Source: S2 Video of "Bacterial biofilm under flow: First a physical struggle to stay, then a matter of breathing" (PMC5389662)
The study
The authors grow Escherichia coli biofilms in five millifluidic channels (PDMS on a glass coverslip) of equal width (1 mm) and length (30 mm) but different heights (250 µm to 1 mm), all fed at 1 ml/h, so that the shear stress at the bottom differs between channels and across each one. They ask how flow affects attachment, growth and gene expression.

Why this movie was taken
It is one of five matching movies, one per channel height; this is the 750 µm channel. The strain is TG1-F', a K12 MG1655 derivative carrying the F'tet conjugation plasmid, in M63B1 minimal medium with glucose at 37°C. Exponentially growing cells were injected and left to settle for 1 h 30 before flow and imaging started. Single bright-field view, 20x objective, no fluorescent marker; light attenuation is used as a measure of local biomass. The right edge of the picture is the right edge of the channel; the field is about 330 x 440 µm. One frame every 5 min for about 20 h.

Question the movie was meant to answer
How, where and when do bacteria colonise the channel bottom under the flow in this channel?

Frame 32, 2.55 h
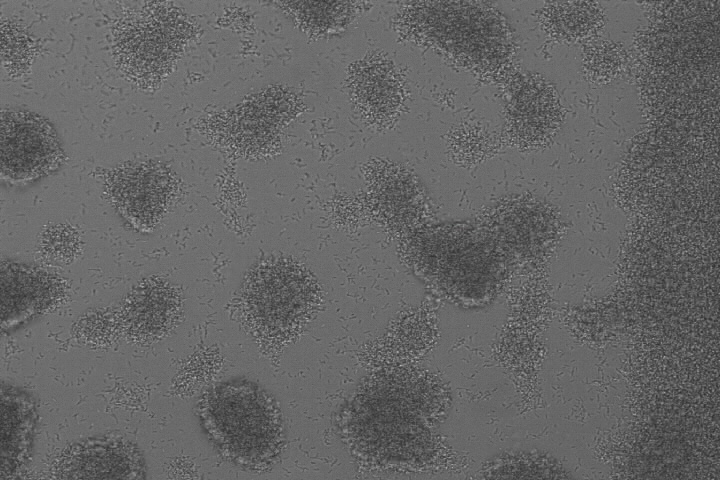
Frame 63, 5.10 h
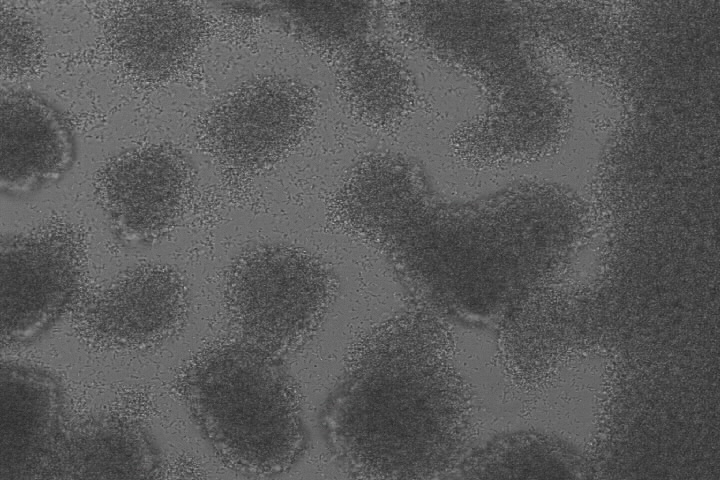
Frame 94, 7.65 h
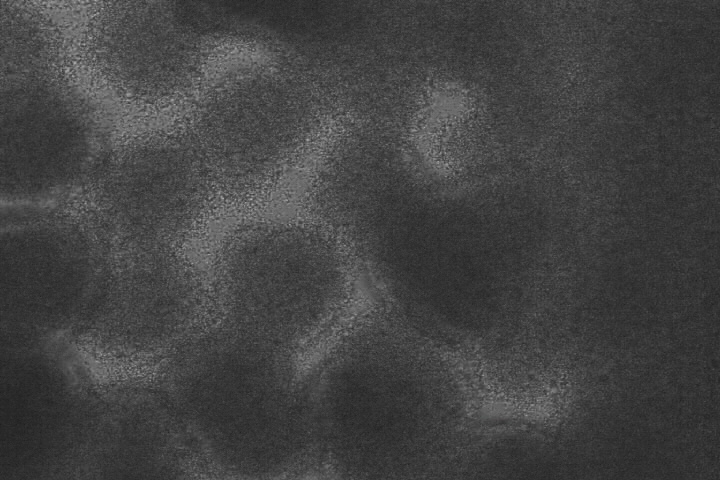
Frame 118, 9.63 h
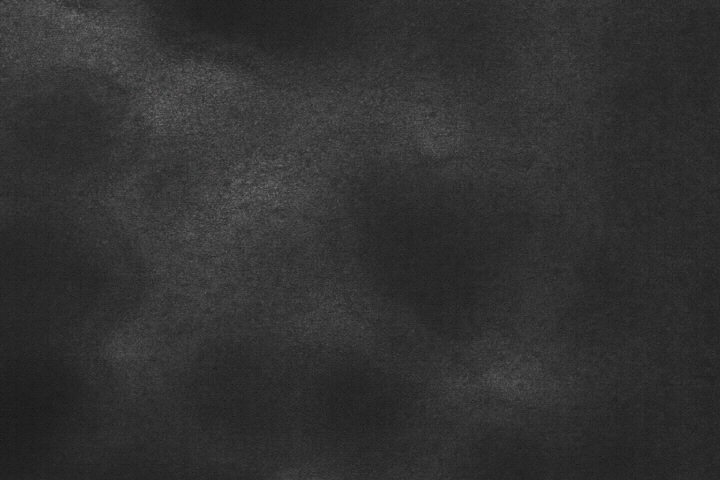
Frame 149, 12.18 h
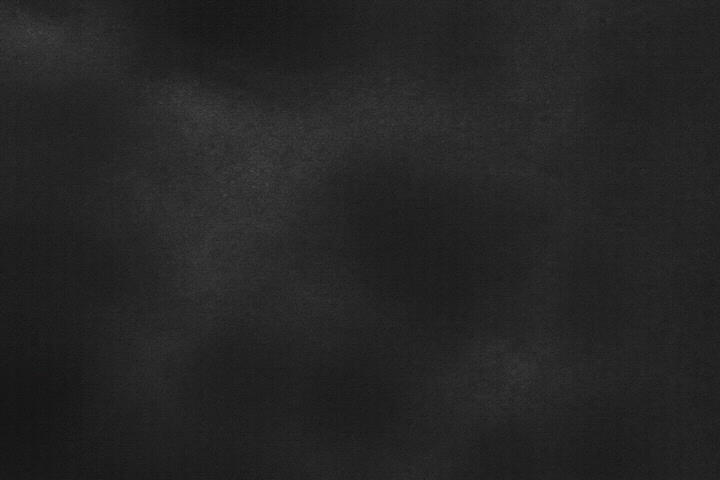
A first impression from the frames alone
Height or steepness at about 5 h seems to sort mounds into winners and losers, and former mounds end up in the thinnest zone. At 4.5-5.1 h several isolated mounds left of the central mass are clearly thicker than the glass around them. By 10.8-12.5 h the thin, bright zone covers not only former gaps but also the ground of some of these mounds, including the oval one. The masses that stay dark (left edge, lower, central, upper) lie near colonies that were darkest, and often bright-rimmed, at 5 h. This refines the earlier note that the early map scarcely predicts the late one: footprint may not predict it, but early height might. Inference: tall mounds may reach faster, nutrient-richer flow and overtop or starve shorter neighbours. Alternatively, tall neighbours may simply spread over or scatter light across the area.

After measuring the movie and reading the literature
Thicker early biofilm mounds mostly keep their lead
In E. coli biofilms under slow flow, mounds that blocked more light at 5 h usually still marked thicker ground at 12 h (8 of 11 here), which fits a head start of about two hours better than tall mounds starving short ones, although the cause was not tested.

The first reader saw that mounds darkest at 5 h seem to become the dark masses of 10-12 h, while some paler mounds end in the thinnest zone. Two limits come first. In this movie all 7 tall mounds are cut by the frame, and the nine interior mounds alone show no significant link. And cause is untested: bright field gives neither height nor lineage.

Within those limits the ranking is there (a check to the eye). Among 22 mounds, attenuation at 5 h ranks attenuation at 12 h (rho 0.53, p 0.011), with 8 of 11 dark mounds staying in the dark half, and the map agrees beyond a shifted-map null. It repeats, more strongly and in interior mounds, in both other channels with mounds, 1 mm and 500 um. The 350 and 250 um channels have none. Area and rim brightness add little here. The oval mound does sink below the former glass around it, but it is one of only 2 of 22 mounds lying mostly in the thinnest tenth, which is mainly former gap.

Are they winners and losers? I asked whether short mounds fall further behind at equal brightness. Here, on average, they do not: about 22 frames (1.8 h) behind at 5 h and 23 at 12 h. In 500 um they catch up. In 1 mm they lose about 9 frames by 10 h and regain part. Interior short mounds lose ground in two of three movies. So a plain head start fits one movie, head start plus levelling another, and the third shows some real early divergence. I put it at 60%.

Starvation fits poorly. Short mounds close to tall ones gain more in two movies and no differently here, and none of 70 mounds had net loss. Spreading neighbours or scattered light fit that better. The authors' estimate that glucose hardly drops and a layer of about 70 um in a 1 mm channel also argue against a race to fast flow, though oxygen could matter.

The paper averages strips along the flow and reports near-constant growth rate with varying lag; it does not follow single mounds. Height advantage is tested in Pseudomonas and modelled; merging without mutual harm is known in S. mutans. What is new is small: early light attenuation ranks mound ground hours later, in three movies.

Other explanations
(a) Tall neighbours spread over, or scatter light onto, short ground: contributor, about 40%, compatible with head start. For: short mounds nearer a tall one gain more in 1 mm (rho distance-gain -0.59, p 0.013, n=17; interior -0.89, n=12) and 500 um (-0.60, p 0.018, n=15; interior -0.55, p 0.098, n=10). In main the mound at (157,35) beside the upper mass goes from lag 27 to 5 to -12. Against: no effect in main (-0.09, p 0.75; interior +0.13), weaker in 1 mm given A63 (-0.42), gone at f180 in 500 um (-0.07); neighbour darkness adds 0.02 in main. Bright field cannot separate overgrowth from scatter.
(b) Tall mounds starve or overtop short ones: about 12%. For: the lag growth of interior short mounds in 2 of 3 movies. Against: distance effect has the opposite sign in 2 of 3 movies and is absent in the third; 500 um short mounds catch up; no net loss in any of 70 mounds; paper's estimate of glucose at least 99.8% of inflow. Oxygen remains possible (1.2% with biofilm in the 250 um channel). Nutrients were not measured per mound.
(c) Height reaches faster, richer flow: about 12%. For: 1 mm gain and lag to f118. Against: no gain-A63 link in main or 500 um; layer about 70 um after 20 h in a 1 mm channel.
(d) Attenuation levelling off (paper: near 0.7; AVI scale differs): explains part of late convergence, not rank or the delay test.
(e) Downstream carriage: best-fit shift at f118 0-12 px; weak.

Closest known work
Nearest: PMC7070081 (passages opened): S. mutans microcolonies merge without significant growth-rate change and show no prey behaviour; 3D confocal. PMC4807362 (passages opened): P. aeruginosa aggregates beat single cells only at high competition, because their tops reach resources; height tested with a 100 um step. PMC4774936 (passages opened): simulation, tall rounded aggregates win under strong competition. PMC8342524 (passages opened): same attenuation measure in a millifluidic channel, four species, no mound-fate test in the passages read. PMC9122948 and PMC4614474 (abstracts only): founder position and early expansion set outcome. Left as new: only that early attenuation of single E. coli F-plasmid mounds ranks local attenuation hours later in three channels; no lineage or height.

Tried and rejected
Area as predictor (weak in main and 1 mm by f145, 0.41; but 0.74 in 500 um, where area and A63 correlate 0.92); rim brightness (no clear independent value); neighbour darkness at three scales (partial near 0, main); downstream shift (0-12 px at f118); other thresholds and core sizes (same); brightness jumps and drift (none found). Interior-tall reference could not be run in main (0 interior tall mounds).

